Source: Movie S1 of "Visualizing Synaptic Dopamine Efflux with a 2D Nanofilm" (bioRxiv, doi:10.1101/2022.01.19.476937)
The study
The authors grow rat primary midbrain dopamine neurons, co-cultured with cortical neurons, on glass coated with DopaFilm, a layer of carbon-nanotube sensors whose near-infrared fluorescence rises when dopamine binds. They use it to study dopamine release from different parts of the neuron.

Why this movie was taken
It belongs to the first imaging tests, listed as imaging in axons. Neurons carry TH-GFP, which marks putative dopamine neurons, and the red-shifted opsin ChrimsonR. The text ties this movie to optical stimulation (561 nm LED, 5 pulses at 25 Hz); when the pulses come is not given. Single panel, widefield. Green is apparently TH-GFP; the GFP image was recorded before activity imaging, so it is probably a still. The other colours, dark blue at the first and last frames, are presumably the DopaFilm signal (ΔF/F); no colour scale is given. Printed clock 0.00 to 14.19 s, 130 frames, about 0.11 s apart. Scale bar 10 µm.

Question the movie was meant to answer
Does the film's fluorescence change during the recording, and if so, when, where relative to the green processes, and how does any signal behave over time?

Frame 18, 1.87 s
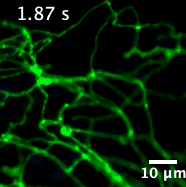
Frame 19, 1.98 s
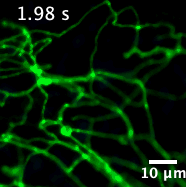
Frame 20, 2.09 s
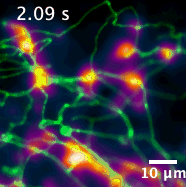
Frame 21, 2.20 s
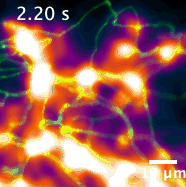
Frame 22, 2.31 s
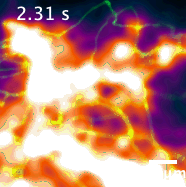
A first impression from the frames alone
Isolated release sites show that the film can fall quickly, so slow sensor unbinding alone may not explain 10 s islands. Seen: both isolated hotspots clip at 2.20-2.31 s, are already shrinking at 2.42 s while the rest of the arbor still gains signal, have lost their clipped cores by 2.75 s, and merge into the background by about 3.5 s. The left patch stays distinct until about 12 s. Inference: at these sites the sensor follows a dopamine fall within a few tenths of a second, giving an internal upper limit on its off-time. Unless film kinetics differ from place to place, the lingering islands then need retained dopamine, continued release or drift. The notes treat sensor kinetics and clearance as inseparable, and this comparison partly separates them. Clipping and the still-rising background limit it.

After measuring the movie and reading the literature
Dopamine film can fall fast; islands not clearly special
The dopamine-sensing film can dim within about a second, so slow release of dopamine from the sensor is unlikely to set the ten-second glow by itself, while the two patches said to linger are at most slightly slower than the two isolated release sites and may owe this to a slow baseline offset.

What could not be tested comes first: nobody measured the film's off-rate here, and only colour-coded, clipped dF/F is available, so mechanism is inference.

After stimulation dopamine appears at discrete axonal sites, spreads and clears over about ten seconds. The reader proposed that two isolated sites fade so fast that slow unbinding cannot explain patches lasting to 12 s.

The early fall is seen at 2 of 2 named sites in one recording. Both leave the display ceiling after 2.31 s while the field mean rises until about 2.7 s. In 0.55 s they lose 18 and 27%, the field 9%. Of five discrete sites, three are clearly faster than the field and two barely. All then follow the field from roughly 29% or below.

The contrast with the patches is not established. Decay constants and half-times overlap. Two other measures go the reader's way: the 50-to-25% fall takes 5.3-5.4 s at the patches against 3.3-4.1 s at the isolated sites, and the late/early ratio is higher. Subtracting each place's end-of-movie level removes the difference. The patches end above typical level though they began at a normal one, so slow drift or a very slow true tail remain possible. They were also chosen for lasting; choosing the latest 5% of random places gives slow half-times too. Retained dopamine is not needed, and not excluded.

The narrower claim, that slow unbinding alone does not set the tail, is better supported by other movies. In TTX, 19 of 19 measured falls at six sites took 0.33-1.54 s; the same sites took 1.76-4.29 s after evoked release (9 falls). Ceilings may differ, but a first-order off-rate would not depend on them. At one site within S2, at one ceiling, seven spontaneous falls took 0.33-1.21 s, though evoked falls there were mixed. A film that unloads slowly only after heavy loading survives this. From S1 itself the strict bound on off-time is 1.7-2.8 s, not tenths of a second. Isolated evoked sites do not vanish early in S2 or S4.

The source largely contains this: Fig. 2B shows the fast-then-slow decay of this field, Fig. 4 and Fig. S5 the TTX and biphasic decays, Fig. 3 the uptake blocker, and the text claims adequate kinetics. The eLife version (PMC9363124) gives axonal tau-off 3.83 s. New here are only a loose off-time bound and a negative result on islands. The deciding experiment is a brief dopamine pulse and washout on cell-free film.

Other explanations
1. Slow unbinding alone sets the S1 tail (about 8%). For: tail constant near 6 s; eLife tau-off 3.83 s. Against: 19 of 19 TTX falls within 1.54 s on the film of S2 and seven spontaneous falls within 1.21 s in S2 itself. Survives only as load-dependent, multi-class kinetics.
2. Retained dopamine or continued release at islands (about 10%). For: 50-to-25% times and late/early ratios are high at both islands. Against: absent after end-level subtraction; islands were chosen for lasting, and simply choosing the latest 5% of random ROIs gives slower half-times (4.62 against 3.63 s); edge touches the border.
3. Film differing by place. Gain variation is probably part of the best explanation (patchy 10 uM wash image; not shown to be this field). Off-rate variation untested, about 7%; per-pixel tau spans 4.75-9.3 s.
4. Baseline drift or F0 processing makes the last islands (about 40% as a contributor, overlapping the best explanation). For: end levels raised at both islands, pre levels not; late texture persists but barely matches early texture (0.75 against 0.20). Cannot be told from a very slow true tail.
5. Clipping creates the fast fall (below 5%): E never clipped and its excess fell 13.6 to 5.5 in 0.55 s.

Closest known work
Nearest: PMC9363124 (opened, passages; eLife version). Same: axonal decay measured (tau-off 3.83 +/- 0.8 s), compared with dLight and GRAB-DA; nomifensine effect; claim of adequate kinetics. Differs: lumped clearance. Left as new: only a loose within-movie upper limit on off-time, and the negative result for islands.
PMC13454505 (opened; review). Same: finite binding kinetics prolong occupancy and need modelling. Differs: general.
PMC13152679 (opened). Same: nanotube dopamine sensor time constants mapped in space, heterogeneous. Differs: striatal slice.
PMC13262247 (opened). Same: heterogeneous recovery and reversibility of single DNA-nanotube sensors, including dopamine. Differs: flow cell, (GT)15, minutes.
PMC11791356 (abstract only): nanotube hotspot imaging in human dopamine neurons.

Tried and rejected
Excess over ring as a direct off-time: not strict (rising surround, patchy gain, uptake at varicosities). Fits with free offset: unstable (A 11.4, B 13.8, C 25 s; patch 6.3, edge 8.4 s), which if anything puts the islands faster. Maximum fractional fall rate in S1: dominated by colour steps. S2 ring-excess half-times: invalid, rings clip. Automatic S2/S3 event lists: included the printed clock, replaced by hand-placed sites. The a check script stopped before finishing S1; completed in a check. The spontaneous S2 site is near the image edge and unusually active, so it counts as support, not proof. Whether the Fig. S2A wash image is this field: unsettled.

